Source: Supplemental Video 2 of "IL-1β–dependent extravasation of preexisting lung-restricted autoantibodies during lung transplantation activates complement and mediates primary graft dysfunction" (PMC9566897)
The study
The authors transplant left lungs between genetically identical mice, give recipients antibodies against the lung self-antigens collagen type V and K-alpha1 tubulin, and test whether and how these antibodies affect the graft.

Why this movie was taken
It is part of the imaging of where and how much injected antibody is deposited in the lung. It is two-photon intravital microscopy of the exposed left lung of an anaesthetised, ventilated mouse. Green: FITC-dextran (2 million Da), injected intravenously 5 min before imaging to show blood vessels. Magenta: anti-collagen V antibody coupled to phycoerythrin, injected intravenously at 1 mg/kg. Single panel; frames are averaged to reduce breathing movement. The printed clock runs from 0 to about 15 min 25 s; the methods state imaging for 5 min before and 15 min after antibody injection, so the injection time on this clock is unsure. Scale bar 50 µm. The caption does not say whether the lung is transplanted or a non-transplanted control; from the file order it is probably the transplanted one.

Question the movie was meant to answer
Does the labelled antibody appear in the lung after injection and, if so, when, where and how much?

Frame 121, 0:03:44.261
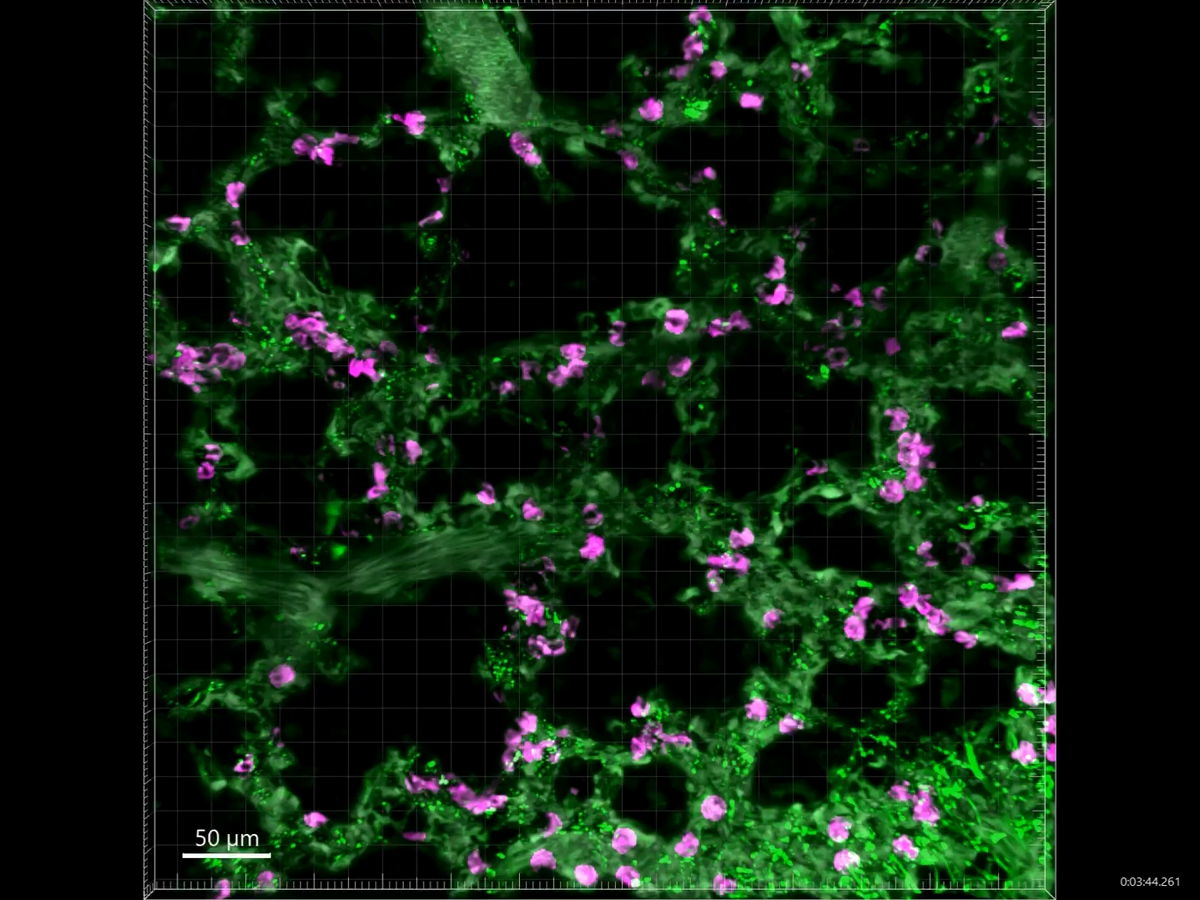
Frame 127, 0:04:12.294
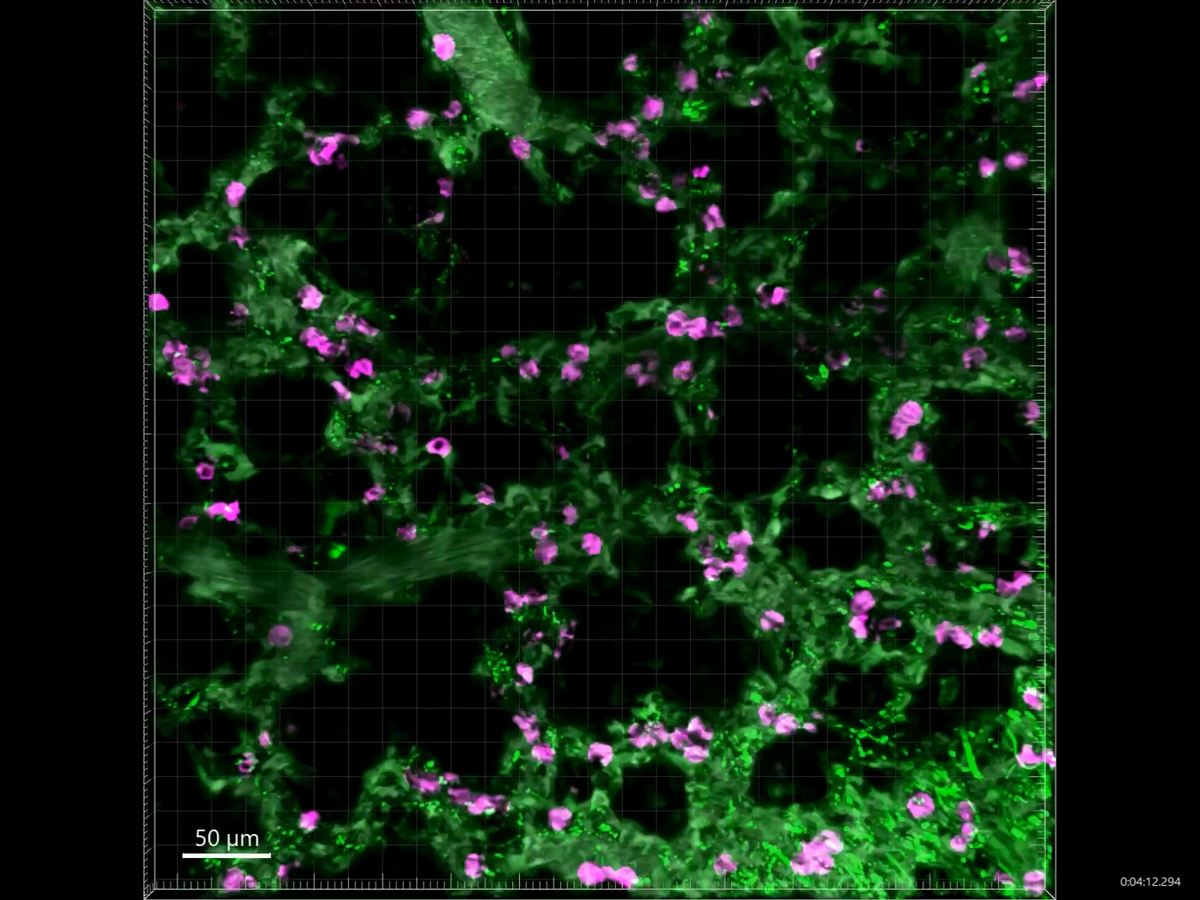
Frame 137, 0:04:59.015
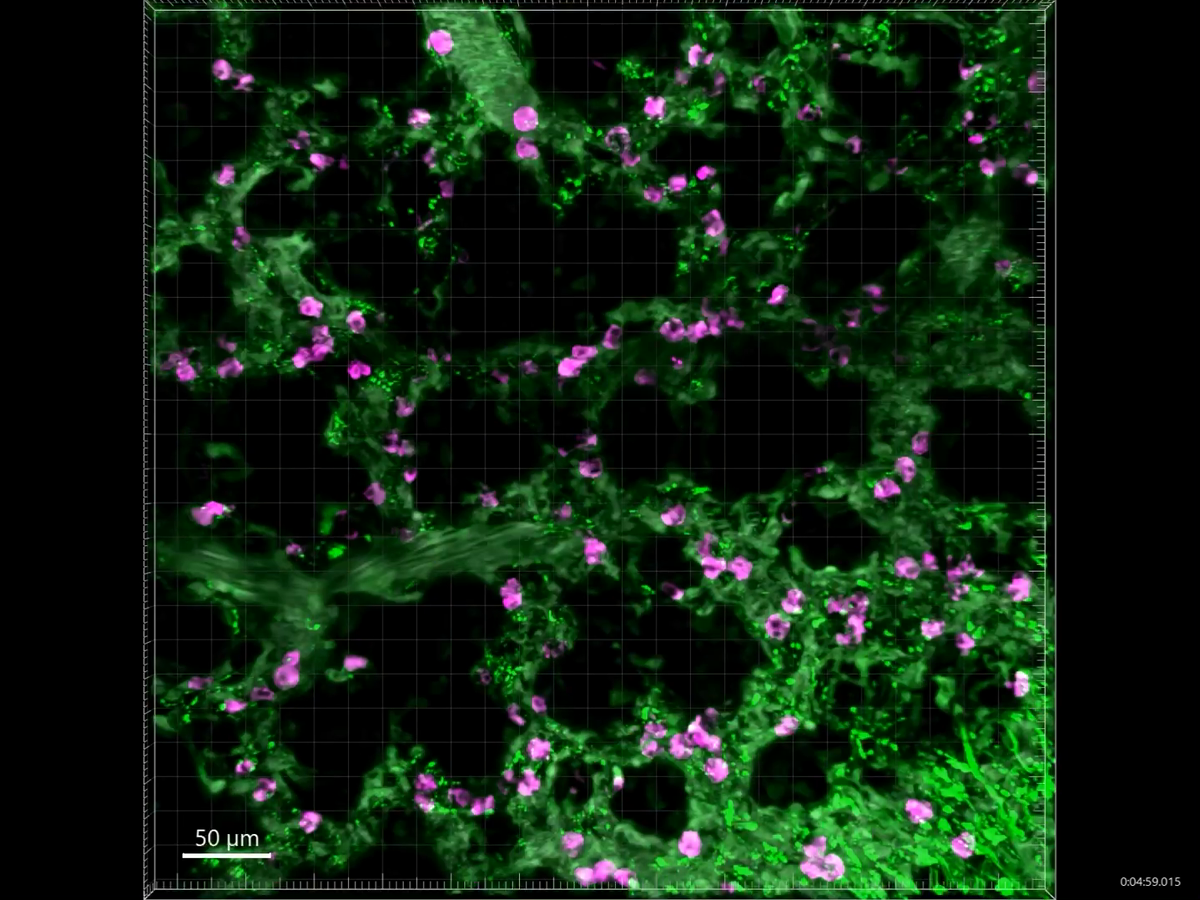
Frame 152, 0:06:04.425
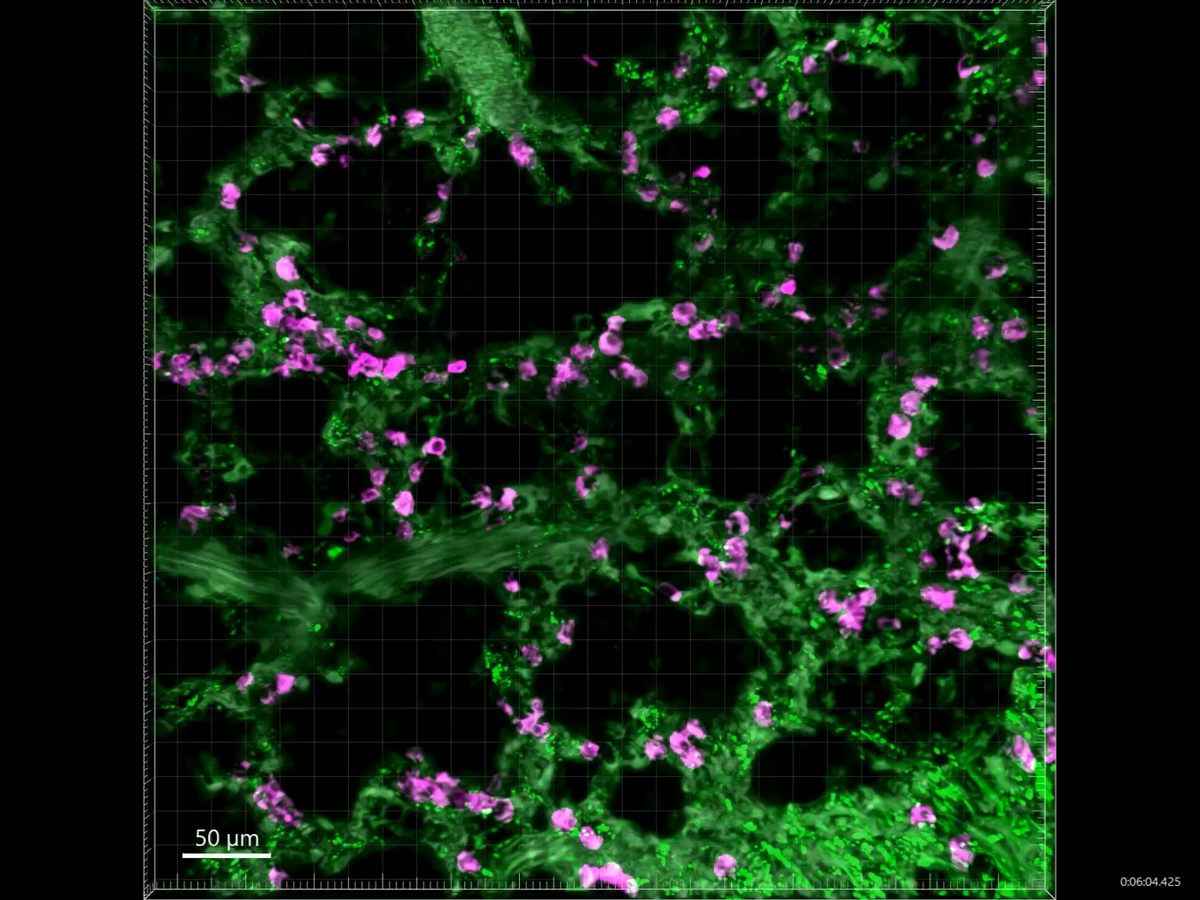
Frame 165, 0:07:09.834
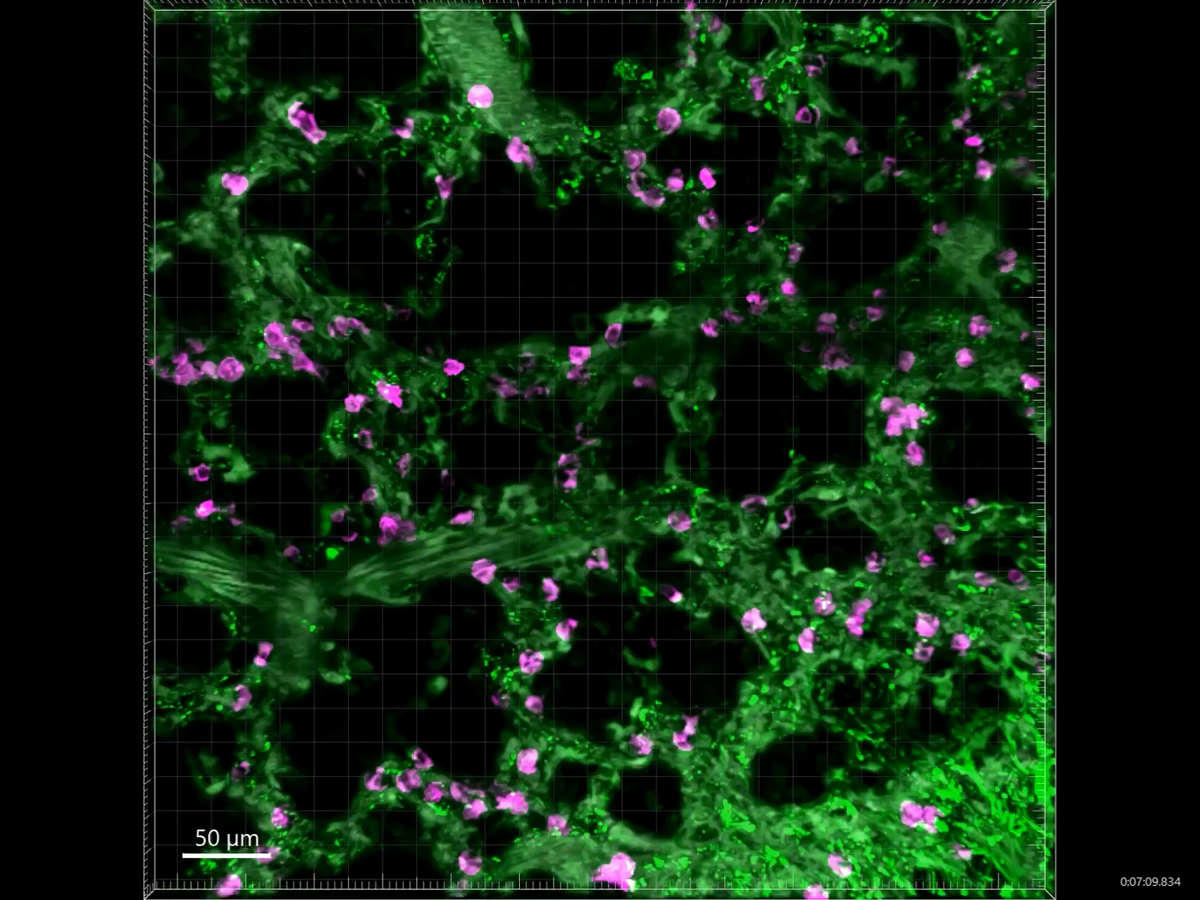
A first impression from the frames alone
The longest-held antibody-labelled bodies may sit beside the fibrous strands. The contact sheets show a bright labelled body near the right edge of this zone from about 3:44 to 15:25. A larger, flower- or doublet-shaped body lies near the bottom of the same zone from about 4:12 to the end, with a weak or absent phase around 7:56-8:15. Both keep nearly the same place while capillary clusters reorganise. The notes record only a short hold of one large cell here. If real, retention is strongest near collagen-like strands. Possible explanations are resident subpleural macrophages or dendritic cells, lodged leukocytes, or local antigen capture. Repeated replacement at one site is also possible, because images refresh only every 19-28 s.

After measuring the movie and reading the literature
Long-held antibody-labelled spots are not fibre-specific
Two antibody-labelled spots in a transplanted mouse lung do stay put for about 13 minutes, but 23 of the 24 longest-held spots lie away from the fibres, and the control lung holds spots just as long.

Tests that could not be run come first. Nothing here identifies the cells, shows that collagen V is what holds the antibody, or proves that one individual occupies a site, because images are 9-28 s apart. There is one field per condition, and no strands were identified in the control.

Two long-labelled sites exist, but not quite as described. The bottom one carries label in 34 of 34 images. It begins at frame 84 as two bodies about 22 µm apart, which join into an aggregate before a single body remains. It lies 77 µm from the nearest long strand and has no weak phase at 7:56-8:15. A flower-shaped cluster truly among the strands is a different object and disperses by about 8 min. The right-edge body, 6 µm from a strand, is present in 29 of 34 images and missing in four, without a clear change of focus.

The decisive test is whether spots near strands are held longer. With drift corrected and the scale bar and frame ticks removed, 24 of 1,892 tracks last at least 20 images, against none in five randomly shifted nulls. So long holding is real and the tracker finds it. Only 1 of the 24 is within 15 µm of a long strand; 20 are more than 150 µm away. Track length does not vary with strand distance (rho 0.015, p 0.50), nor between the fibrous zone and the rest (2.64 v 2.89 images, p 0.52). The long-held share is nominally higher near strands (0.183 v 0.113), but it comes from that one track and random placement of the strand mask often equals it (p 0.22). With only 61 near tracks, a modest effect could be missed.

The control lung also holds spots: 24 of 976 tracks. Long holding is therefore not shown to be due to transplantation.

The best reading is a stationary fraction of labelled, leukocyte-sized bodies. Intravital work describes marginated lung neutrophils as tethering, crawling or adherent, with 35% stationary (PMC8089477). Cell type, position inside vessels and Fc-receptor capture remain inference. So does collagen: excitation at 1000 nm could place second-harmonic light near the green channel, and a strand is already seen at frame 78.

The paper reports deposition and shows this movie, flipped, as the transplant row of Supplemental Figure 1, with stills in Fig 1F and fixed staining in Fig 6F. The parts opened do not mention dwell or strands. The persistence is real and ordinary; the link to fibres is unsupported.

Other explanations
(a) Preferential retention beside collagen-like strands: about 4%. For: right body 6 µm from a strand; near share 0.183 v 0.113. Against: 1 of 24 long tracks near, 1.3 expected by chance, p=0.22, rho 0.015; bottom body 77 µm away; the cluster within the strands disperses. With so few near tracks (61), a modest effect cannot be excluded.
(b) Right body is a resident subpleural macrophage or dendritic cell: about 15%, for that one body and compatible with the main account. For: fixed site for 13 min. Against: missing in 4 images and weak in 1 without a clear focus change; no marker.
(c) Successive replacement at a favoured site: about 30% for the bottom body, about 25% for the right one. For: two bodies become an aggregate and then one, area varies threefold; the right body has gaps. Against: not separable at 9-28 s.
(d) Artefact (drift, repeated frames, overlays): under 5% for the two bodies. Overlays did add some false long tracks in my first runs and were removed.
(e) Local collagen V binding: under 5%. No magenta outline of strands seen; no isotype-PE movie to test it.

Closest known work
PMC8089477 (passages opened) is nearest: lung intravital imaging; marginated neutrophils tether, crawl or adhere and cluster after E. coli. Same: stationary and clustering leukocyte-like bodies in lung. Differs: identified neutrophils, no anti-collagen V. Left as new: only that bodies labelled by injected anti-collagen V behave this way, an expected case.
PMC8026186 (passages opened): two-photon imaging of CCR2-GFP monocytes in transplanted mouse lung with blood-vessel label; density and extravasation measured; no antibody-labelled dwell or strands in the passages read.
PMC9566897 (source, opened): deposition of this antibody, no dwell.
PMC9128835 (not opened; abstract opening): injected fluorescent anti-CD45.2 as a leukocyte label.
PMC5742122 (not opened; abstract opening): review of patrolling monocytes.

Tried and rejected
Strand-linked retention: rejected as a detectable pattern by distance correlation, zone test, random placement of the strand mask and nine settings. Chance overlap of dense spots: rejected by nulls. Drift: measured, corrected. Weak phase of the bottom body: rejected. Focus change as the cause of the right body's gaps: not supported. Persistence as a transplant effect: not supported (24 of 976 in control).
My own corrections: the first tracking runs kept scale-bar text and frame ticks (two control 'full-length tracks' at x206 and x250, y838, and probably the near track at x1044). I also withdraw 'commoner in the control' as a raw count: at four thresholds, tracks >=20 number 24, 24, 21, 15 here and 27, 24, 18, 16 there; only the share of observations is clearly higher in the control (0.21-0.27 v 0.09-0.12), and different brightness and crowding could cause that.

